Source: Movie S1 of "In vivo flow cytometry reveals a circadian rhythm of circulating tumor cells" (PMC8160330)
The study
The authors implant GFP-expressing human prostate cancer cells (PC3) in the prostate of nude mice and count tumor cells passing through an ear artery. A 488-nm laser sheet crosses the artery, and a photomultiplier records fluorescence from each passing labelled cell.

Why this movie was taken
It is an in vitro simulation, not a mouse. A syringe pump drives cells through a glass capillary at about the flow rate of the mouse ear artery (~10 mm/s). Movie S1 is for a single cell; its companion, Movie S2, is for a cell cluster. The cell line in the capillary is not stated. The image is greyscale; a drawn blue line labelled "Laser" marks the laser. An inset graph with a red trace is present in later frames; its axes are not explained. Scale bar 20 µm; frame timing and playback speed are not stated.

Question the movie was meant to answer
What signal, if any, is recorded when a cell passes the laser line?

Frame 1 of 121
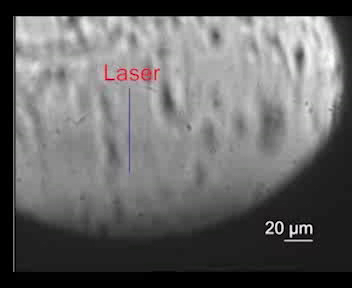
The system is a stand-in for a tumor cell travelling through an ear artery: a suspended cell is pushed by a syringe pump along a glass capillary, with no vessel wall, pulse or crowd of blood cells to complicate its passage. In the mouse, GFP made by PC3 cells that have left the prostate tumor distinguishes them from blood cells. A labelled cell should emit only while its fluorophore is inside the 488-nm sheet, so the photomultiplier should record a brief pulse whose height reflects the fluorophore excited and whose width reflects cell length, sheet thickness and speed. At about 10 mm/s, a cell 18–21 µm across, as reported for a cultured PC3-derived line (PMC7782084), would move its own length in roughly 2 ms, so following it frame by frame would need fast recording and slowed playback. The test is whether each passing object gives one separable signal. Because a single cell and a clump would give pulses of different width, the pulse should also help tell which of the two this file shows.

For now the detection zone appears empty. No rounded cell body can be recognised at the laser line, and no trace is displayed yet. The blurred dark patches elsewhere vary in size and shape; they are probably out-of-focus texture or material on the glass, but one frame cannot exclude a cell among them. Whether they stay put will tell.

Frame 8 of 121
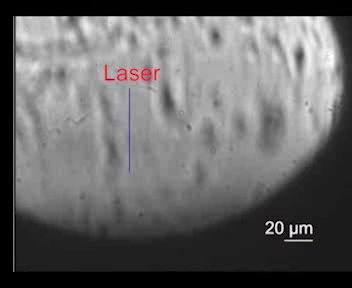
No cell has yet entered the detection zone: the laser line stays clear of any travelling cell body, and no trace is displayed. The dark patches hold their positions and shapes throughout, so they are not cells carried by the flow. This supports the earlier guess that they are fixed texture or material on the glass, though a cell stuck to the wall could also stay still. A few tiny rings become slightly clearer without moving, probably through video compression. They are also far smaller than a carcinoma cell.

The stillness does not show that the pump is stopped, because clear fluid without particles leaves no visible sign of flow. At 10 mm/s, a cell would cross this field of roughly 230 µm in about 23 ms, so with unknown frame timing a passage between frames cannot be excluded. Biologically, this resembles the interval between rare tumor cells in blood, when the detector should record only background.

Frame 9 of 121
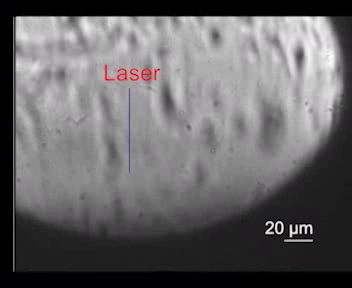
No cell enters the detection zone over this single frame step: nothing rounded and of carcinoma-cell size appears on either side of the laser line, and no trace is displayed. The dark patches and the fine wavy mark upstream or downstream of the line (flow direction is still unknown) keep their places, so they again behave as fixed material rather than suspended cells. Slight changes in their sharpness are no more than video flicker.

The capillary therefore still gives a cell-free baseline. With no labelled cell in the sheet, the photomultiplier should be reading only background, such as scattered light and detector noise, against which a cell's pulse would have to stand out; that level cannot be checked until the trace appears.

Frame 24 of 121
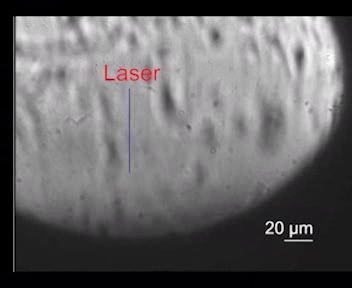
The capillary remains without a visible travelling cell, and the detection zone is unchanged: no rounded body of carcinoma-cell size approaches or crosses the laser line, and no trace is displayed. The dark patches, tiny rings and wavy mark again keep their places, strengthening the view that they are fixed to the glass or lie outside the moving fluid. Slight changes in their sharpness do not indicate cell movement.

The long empty interval fits a dilute suspension, though the cell concentration is not given. Wide spacing would matter for this test, because two separate cells inside the sheet together could merge into one pulse and be mistaken for a cluster. With no labelled cell in the sheet, no cell-derived fluorescence is expected, but this cannot be checked without the trace.

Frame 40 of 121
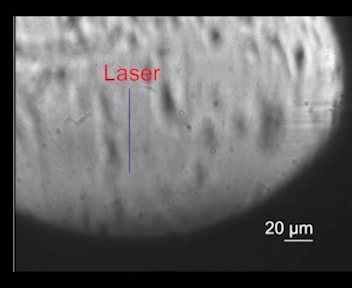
A suspended object now seems to be entering the illuminated field from its curved edge. The rim first brightens slightly where the object will appear, as a refracting body just outside the lit area might do. A band of fine parallel streaks then appears there in a single step and stays in place, reaching inward as far as the large dark patch. The streaks run at right angles to the laser line, as expected if a fast-moving body smears its scattered light along the flow during one exposure. The visible part of the band is about 45 µm across and 45 µm long, cut off by the rim. That breadth lies across the flow, so motion smear does not explain it; it is more than twice a typical cultured carcinoma cell and fits either a strongly defocused cell or a clump. Fixed specks remain visible through it.

If this is a cell or clump, it should travel toward the laser, but the band has held its place since it appeared, so direction is not yet secure. A passing fragment or a readout artefact is also possible. The band remains roughly 110 µm from the line, where the sheet should not yet excite its fluorophore, and no trace is displayed.

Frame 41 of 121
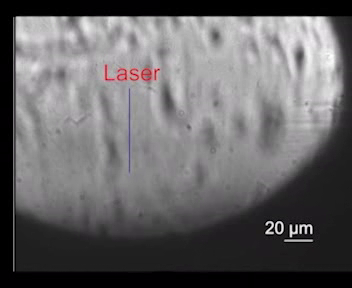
The suspended object has not advanced: the streaked band near the curved edge keeps the same place, length and texture over this single frame step, and no rounded body reaches the laser line. A freely carried cell at 10 mm/s would move 10 µm every millisecond, so it could not really pause here. The streak pattern is reproduced in fine detail, which points to one camera picture shown again rather than to a fresh exposure of the flow. The stillness therefore counts neither for nor against a moving cell; something stuck near the rim, or a recording artefact, would look the same for now.

Nothing labelled is visibly in the sheet, so no cell-derived fluorescence would be expected yet, and no trace is displayed to test that. A cell should next appear displaced along the flow, closer to the line.

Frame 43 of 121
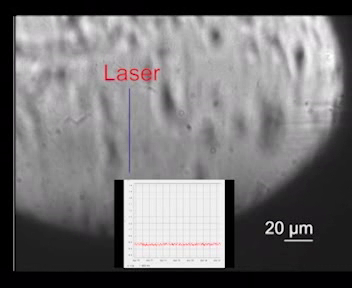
No labelled cell is contributing fluorescence to the detector yet. The trace, now displayed, runs flat from end to end with only fine ripple, while no cell body lies at the laser line. This is the first direct support for the cell-free baseline expected earlier. The low, steady level above the bottom of the graph is probably scattered light, stray fluorescence and detector offset, with the ripple coming from photon and electronic noise. In a mouse, tissue autofluorescence would probably raise this floor, so a tumor cell would need enough GFP to rise clearly above it.

The trace already spans the graph's full width, so its timing relative to the image cannot be confirmed. The suspended object near the curved edge is still shown in the same picture, so its lack of advance again says nothing about whether the flow carries it. Without a cell in the sheet, the flat trace says nothing yet about pulse height or width.

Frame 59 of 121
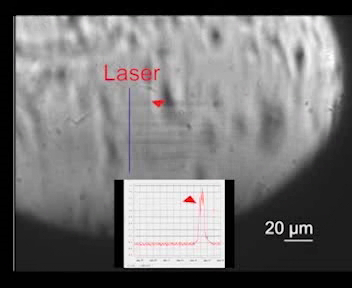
A suspended labelled object, more likely a cluster of tumor cells than one cell, is now carried by the flow to the laser line, and the detector shows one tall pulse. Its streaked band moves from the curved edge to the line in jumps of about 39 µm separated by pauses, because each camera picture is held for several movie frames. At 10 mm/s, each jump would take about 4 ms.

The band is nearly 50 µm across the flow, a direction in which motion does not smear it. In the companion recording supplied as the single-cell case, the band is only about 14 µm across. Strong defocus could broaden a single cell, so breadth alone does not settle cell number.

The trace rises steeply, reaches a summit split by a notch and falls back to its former baseline. The companion's single cell gives a smooth, single-topped, narrower spike: at half height this pulse is about 3.5 times wider in graph divisions and about 2.2 times wider as a share of the graph, though the time scale here is unreadable. Two or more cells crossing the sheet one after another would give both the extra width and the split summit; defocus in the image would explain neither. In another flow cytometer, GFP pulses also widened from single tumor cells to clusters (PMC9232518). Uneven label inside one large cell is a less likely alternative.

The pulse starts while the band is still some 75 µm upstream and finishes before it crosses the line. Trace and image are therefore not synchronised as shown, so linking this pulse to this object rests on the added arrowheads.

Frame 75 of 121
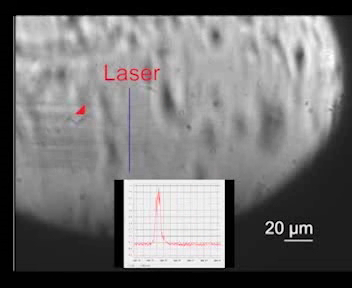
The labelled object, more likely a cluster than one cell, has now crossed the laser sheet and is being carried away downstream. Its streaked band first straddles the line, holds there through several movie frames, then lies wholly beyond it, another step of roughly 40 µm. It keeps its lane and its breadth of nearly 50 µm, as expected for a body following a streamline in laminar flow, and shows no obvious break-up. If it is a cluster, its junctions have held through the crossing, although blur could hide small fragments.

The detector record gains no second pulse: the existing peak scrolls back with its height and notch unchanged, followed by flat baseline. Fluorophores stop emitting within nanoseconds of leaving excitation, so a departing cell should leave no lasting signal. The pulse's drawn-out trailing foot is not special to this object, because the companion single-cell pulse has one too. That favours the sheet's edge, stray light or the electronics over dim material trailing behind, though it does not exclude such material.

The visible crossing coincides with baseline, confirming that the trace runs ahead of the images. One object and one pulse match in count, so cells travelling together would be registered as one event, distinguishable only by pulse width and shape.

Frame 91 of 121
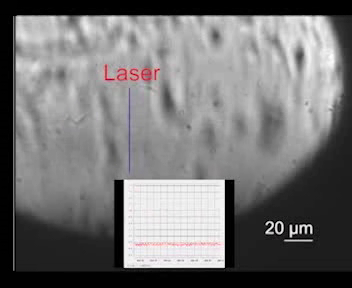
The labelled object, more likely a cluster than one cell, has now been carried out of the field, and the capillary is cell-free again. Its streaked band fades to faint traces at the downstream edge and then disappears, leaving only the fixed texture. Nothing new remains at the line or along its lane, so the object shows no sign of sticking to the glass or shedding large fragments.

The pulse slides off the graph because the time window scrolls, not because fluorescence is decaying. The trace behind it stays flat at the earlier baseline, with no second pulse, so no separate labelled cell followed closely enough to be recorded. This baseline cannot show whether the object stayed intact: flow would sweep released dye or GFP away within milliseconds, and damage downstream of the sheet would go unrecorded.

The detector is thus ready for another event. In a mouse, each pulse would record a passage rather than a unique cell: a single cell or a cluster might lodge in a downstream capillary, break apart, or recirculate and be counted again.

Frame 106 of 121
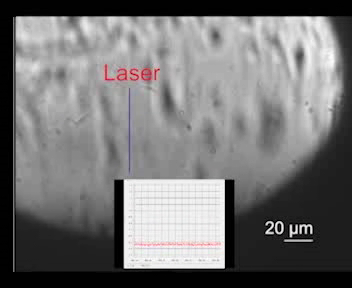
The capillary stays cell-free and the detector stays at baseline. No new streaked band enters along the lane the first object used, and the trace keeps its earlier level with only fine ripple. The specks and rings on the glass sharpen slightly without moving, so they are not arriving cells.

This quiet stretch adds a modest specificity check: medium without a visible cell produces no pulse-sized signal, so the earlier peak probably came from labelled material rather than from random noise. The ripple is also far smaller than the notch in that peak, so ordinary baseline noise did not split its summit. Because trace and images are not synchronised, the match holds only for the sequence as a whole: one object, one pulse.

The baseline cannot reveal an unlabelled cell, or in a mouse, a tumor cell that had lost GFP expression.

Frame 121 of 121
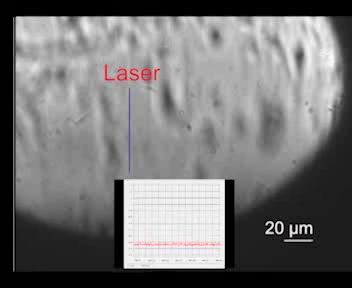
No further cell reaches the detection zone before the movie ends: the lane across the laser line stays empty and the trace keeps its flat, finely rippled baseline. The ripple pattern and time-axis labels keep changing, so the detector record is still advancing and the flatness is not a frozen graph. With no labelled cell in the sheet, background and noise are all that should remain.

Across the whole movie, one travelling labelled object is matched by one brief pulse rising well above background. That supports counting passages by pulses, although the two records are not synchronised. The companion single-cell recording shows a narrower body and a smooth, narrower spike, so the broad body and wide, notched pulse here fit a cluster of cells better than one cell. The number of cells cannot be read from either record. In a mouse, tissue scattering, autofluorescence, pulsing flow and varying GFP levels would probably blur this difference, and slow flow would also widen a single cell's pulse.

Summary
A suspended labelled object is driven by a syringe pump through a capillary that stands in for the mouse ear artery. Its fluorophore should emit only while it is inside the 488-nm sheet, so each passage should become a brief photomultiplier pulse. Frame timing is not stated, so times here are frame numbers. The lit field was cell-free until about frame 31. The rim brightened from frame 32, and at frame 37 a streaked band, a body smeared along the flow during exposure, entered at the curved edge. The trace was displayed at frame 43 and was flat. From frame 48 the object moved in held steps of about 39 µm, reaching the laser line at frame 59, while one tall, notched pulse appeared in frames 51–59. The object straddled the line in frames 64–74, was downstream at frame 75 with the trace back at baseline, and had left the field by frame 85. No second object or pulse followed through frame 121. The pulse finished before the displayed crossing, so the two records are not synchronised. Although captioned as the single-cell movie, this recording differs from the companion supplied under that caption and fits the cluster movie better.

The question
The movie answers this partly. It shows one fluorescence pulse, well above a low, finely rippled baseline, accompanying the passage of one object. Frames 43–50 show the baseline before the pulse, frames 51–59 the pulse and the object's approach, frame 75 the object beyond the line with the completed peak, and frames 86–121 baseline without an object. Because the pulse precedes the displayed crossing, the link rests on one object matching one pulse in count and on the added arrowheads. The object is probably a cluster: it is nearly 50 µm across the flow, against about 14 µm in the companion single-cell recording, and its pulse is 2–3.5 times wider and notched where the companion's is smooth. So cells travelling together give one event, told apart by width and shape rather than by count. A single event of each kind cannot show repeatability, and the unreadable axes here prevent measuring pulse height or duration.

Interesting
1. The peak is notched, and the baseline ripple is far too small to have split it. Two or more cells of a cluster crossing one after another is the likeliest cause, with moderate confidence; uneven label within one large cell is possible. Sorted single cells and known doublets, imaged in fluorescence while pulses are recorded on a shared clock, would separate them.

2. The pulse falls with a drawn-out foot. The companion single-cell pulse has a similar foot, so the sheet's edge, stray light or detector electronics are likelier than a bleb or fragment trailing this object. Fluorescent beads should show the same foot if it is instrumental, and a membrane dye could reveal blebs.

3. The band is nearly 50 µm across the flow, more than twice the 18–21 µm reported for a cultured PC3-derived line (PMC7782084), and keeps its lane and breadth without visible break-up. A cohesive cluster explains both this and the wide pulse; defocus may add to the breadth but would not widen or split the pulse. In a microfluidic circuit, breast cancer cell clusters broke up more as wall shear rose, measured after six hours of circulation (PMC7808575), so surviving this brief passage says little about longer travel. Shorter exposures at the focal plane would measure true size, and a range of flow speeds would test how firmly the cells hold together.

